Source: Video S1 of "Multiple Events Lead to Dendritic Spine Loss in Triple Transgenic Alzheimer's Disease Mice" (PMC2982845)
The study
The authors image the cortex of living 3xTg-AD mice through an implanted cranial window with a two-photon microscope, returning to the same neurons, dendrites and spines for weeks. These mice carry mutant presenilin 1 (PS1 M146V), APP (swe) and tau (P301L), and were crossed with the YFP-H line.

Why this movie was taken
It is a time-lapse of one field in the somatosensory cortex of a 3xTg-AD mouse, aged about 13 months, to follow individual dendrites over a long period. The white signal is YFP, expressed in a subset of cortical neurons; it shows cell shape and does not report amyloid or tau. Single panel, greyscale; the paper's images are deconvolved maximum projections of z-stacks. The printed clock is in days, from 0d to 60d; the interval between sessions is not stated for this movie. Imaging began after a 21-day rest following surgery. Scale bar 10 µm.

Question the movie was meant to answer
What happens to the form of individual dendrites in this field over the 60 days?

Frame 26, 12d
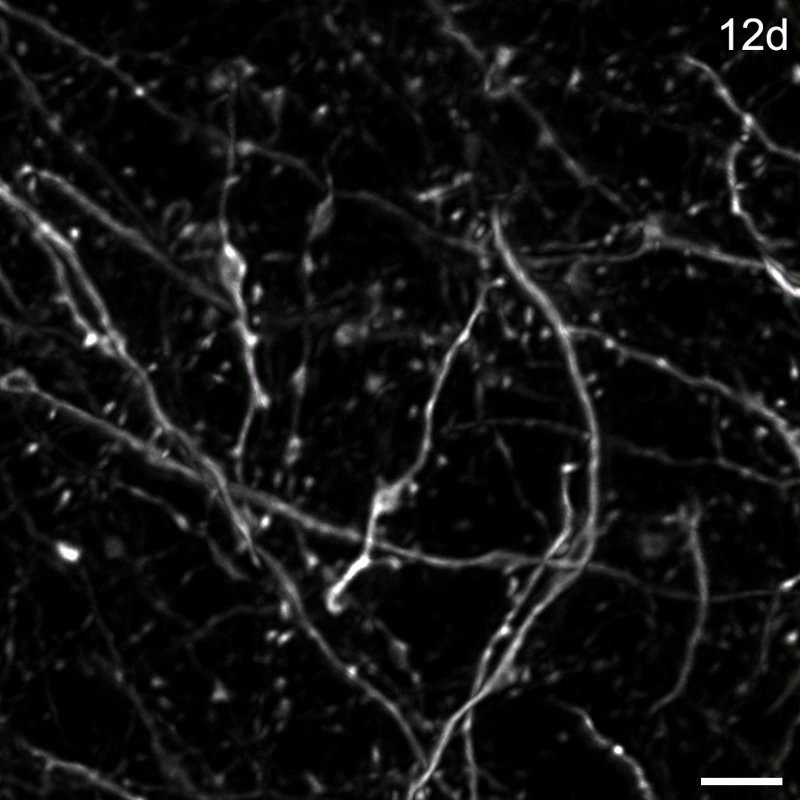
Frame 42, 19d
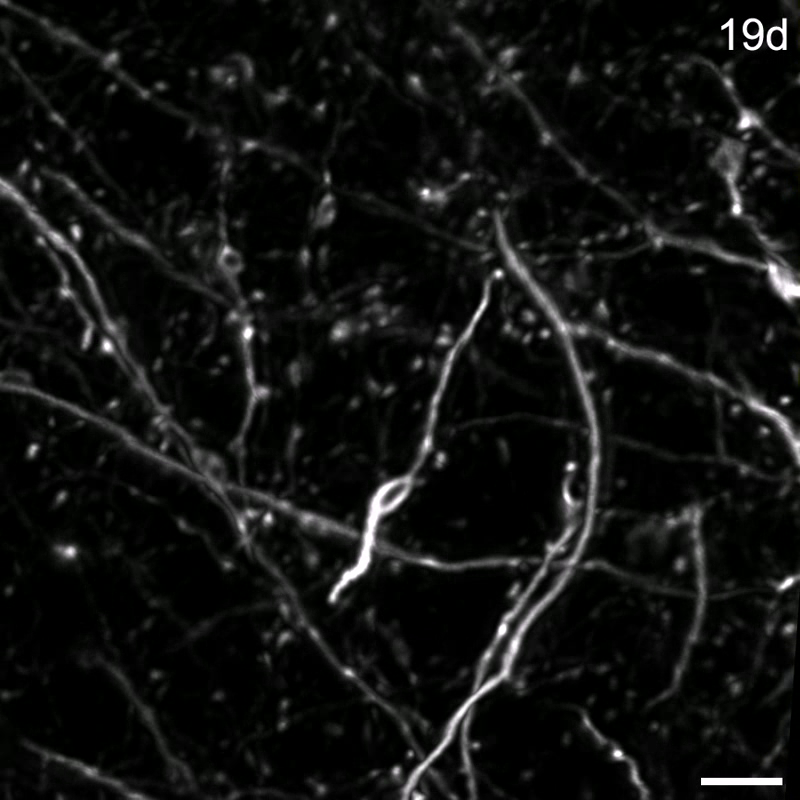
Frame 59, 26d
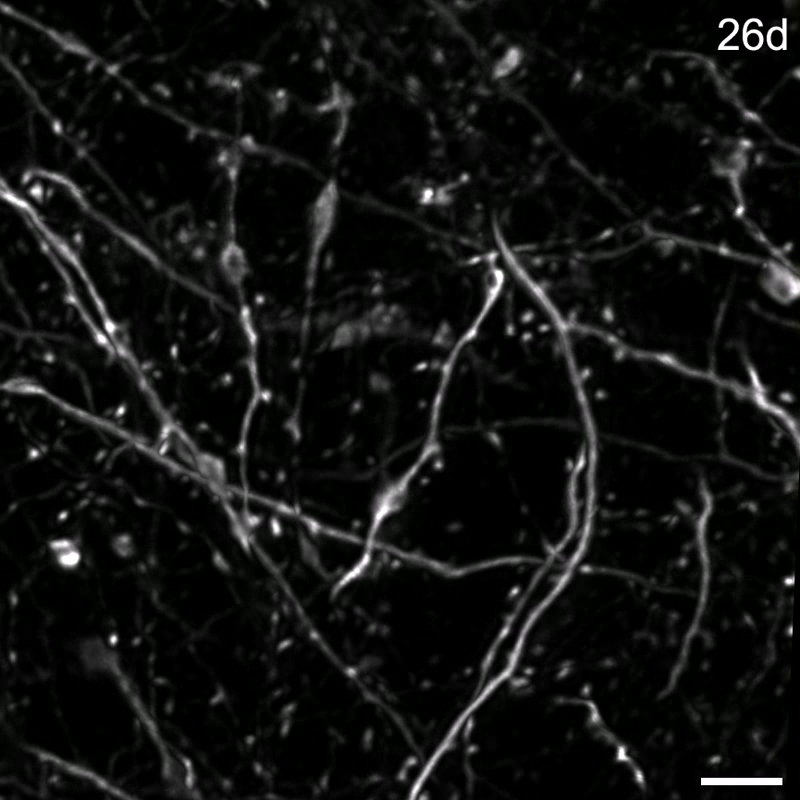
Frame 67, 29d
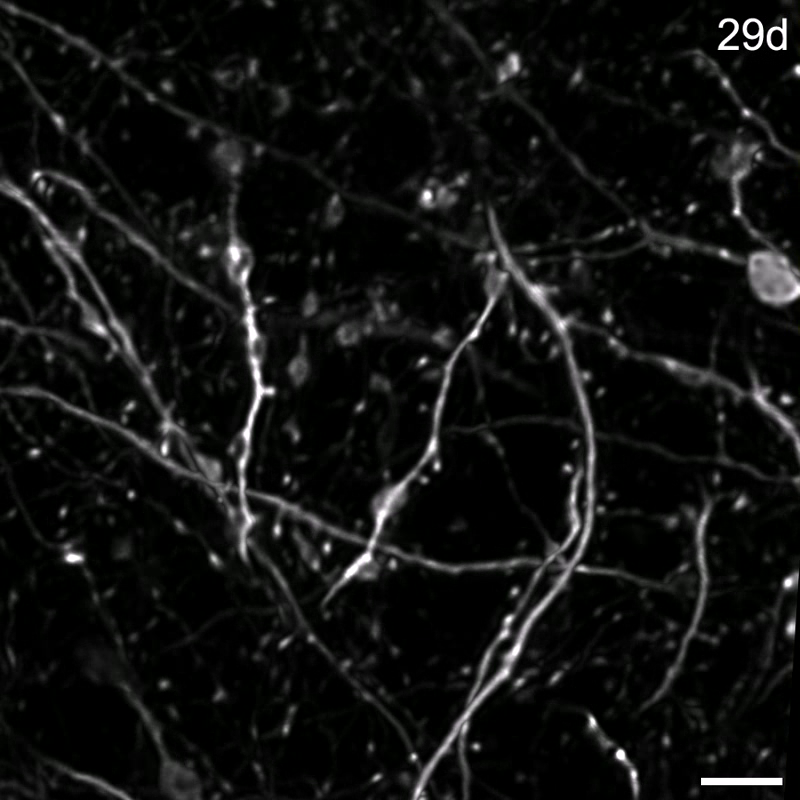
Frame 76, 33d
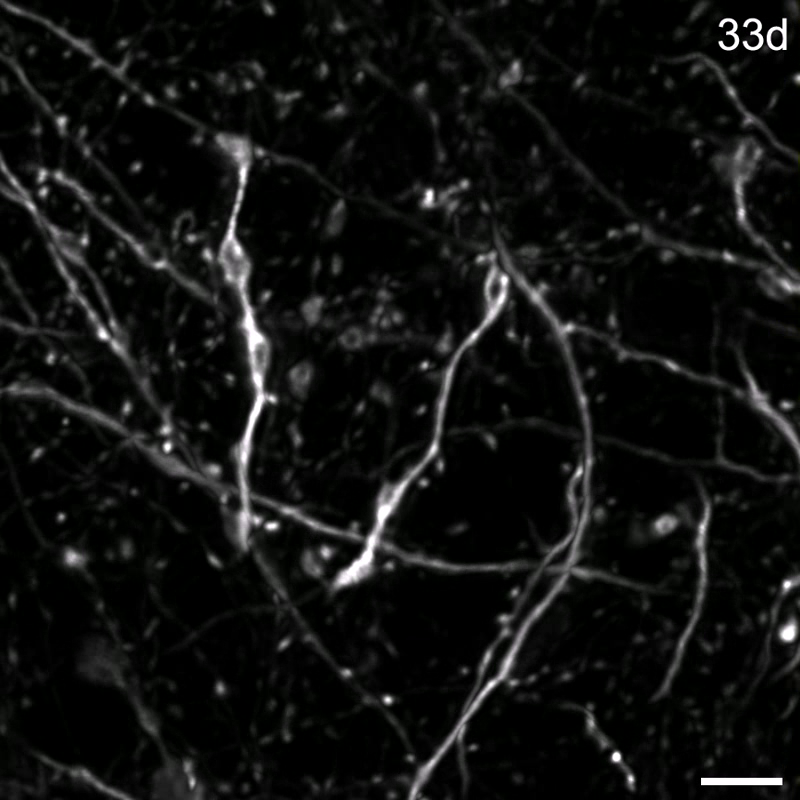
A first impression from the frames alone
Transient swellings at day 12 mark where the largest bulbs form weeks later. Seen: the bend bulb and the upright's spindle at day 12 shrink or hollow out, and the biggest bulbs after day 40 occupy the same places to within about a bulb width. The kinked process's day 4 bulb, nearer its lower end, did not become a final bulb, so prediction is imperfect. Inference: a local lesson survives apparent recovery, such as damaged microtubules, a fixed external stressor or a residual organelle plug.

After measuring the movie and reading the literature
Two early dendrite swellings persist, then enlarge
In one field of one mouse cortex, two early dendrite swellings never went away and later grew, in place, into two of the largest bulbs, while three other early swellings stayed small or collapsed and three other late bulbs had no early swelling.

The first reader proposed that two swellings appear at day 12, fade, and mark where the largest bulbs form weeks later, so that a local lesion outlasts an apparent recovery. The tests a predictive claim needs (blind 3D mapping, many fields, control mice) cannot be run on this one movie, and the counts available here limit it: of five early swellings, two became large bulbs; of five final bulbs circled by the authors, two had a swelling by day 12.

For the two named sites the place is right. The movie holds 18 distinct sessions in good register. Along straightened neurites the swelling at the bend stays within about 1 µm from day 8 to day 60, and the upright one within 1-2 µm; final bulbs are about 8 µm wide.

'Transient' is wrong at both sites. The bend swelling is a ring by day 8, reaches 3.3 µm by day 15-19, eases to 2.5 µm at day 29, then expands from day 36 to 8.3 µm. It is never narrower than about two and a half times the shaft. Its dip holds at three thresholds, though two of three control stretches also narrowed by 11-13% against its 25%. The upright swelling wavers between 2.7 and 3.7 µm with no decline and then jumps at day 40. The simplest account is one persisting lesion per site, slow at first and then fast, with no hidden memory of injury.

Prediction is weak. On the kinked dendrite the early peak lies 0.6 µm from the final one, a match expected by chance about 5% of the time. On the upright process crossing axons spoil the same test. Both sites were picked after seeing the result. Elsewhere, a swelling low on the kinked dendrite vanished, returned in place and ended small; a right-edge bulb collapsed after day 29; a thin process's swelling stayed small.

The source paper shows this field in Fig. 3 and circles the bend swelling from day 12 to day 60; its text reports rising mean volume but not the stall, the dip or the collapses. PMC5296955, on axons near plaques, already describes swellings that grow and shrink and re-form at the same point. What is left as new is a dendritic example in cortex the authors call plaque-free, from one field of one mouse. The cause is untested: the label shows shape only.

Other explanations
1. True recovery, then re-formation at a remembered site (about 10% for the two named sites). For: bend area falls about 30% before regrowing. Against: never shaft width; upright shows no decline. The kinked lower swelling fits this better (1 of 5): gone days 12-29, back days 33-43, but overlapped by a neighbour in projection and small at the end.
2. Projection, focus or deconvolution artefact (about 5% for the swellings; higher, perhaps 25%, for the size of the dip). For: day 8 is hazy, day 19 bright; two of three kinked control windows also narrow by 11-13%. Against: persistence over 16 sessions and three thresholds.
3. Chance coincidence of sites. Against: the kinked match to 0.6 µm has about 5% chance. For: two sites chosen afterwards, upright peak matching failed, p values uncorrected.
4. A plaque as fixed external stressor: unlikely; the paper states the somatosensory cortex is plaque-free even at 20 months. Other external stressors: untested.

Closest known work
Nearest: PMC5296955 (opened; axonal dystrophies near plaques, dE9 and APP-PS1 mice). Same: dystrophies 'did not grow continuously; indeed their volume grew and decreased over time'; larger ones lived longer (r=0.50); some disappeared and new ones appeared 'at the same point of the axon'. Differs: axons, plaque-associated, no tau transgene. Left as new: the same kind of life history at individual dendritic swellings in plaque-free cortex, 2 sites in 1 field.
PMC2982845 (source, opened): same dendrite, bend swelling circled day 12-60, rising mean volume; per-site dynamics not discussed.
Abstract openings only, not opened: PMC7886671 (reversible axonal varicosities), PMC12502544 (long-lasting dendritic beading after seizure-like activity), PMC7750631 (dendritic dystrophy in fixed human tauopathy tissue).

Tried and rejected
Bulb area by fixed threshold plus opening fails where a neighbouring loop is filled (bend at threshold 40, several sites at day 0); used only for the right edge, upright and onset checks, backed by eye. First session indexing was off by one and gave a false duplicate; corrected. Upright widths at y about 480-510 px are crossing axons; the mask leaves residue at y=512, which spoils peak matching there. Tests needed but not possible here: blind 3D mapping of early swellings, other fields, control mice, amyloid, tau or organelle labels. Searches found no paper on dendritic dystrophies fluctuating or re-forming at one site, which is not proof of absence.

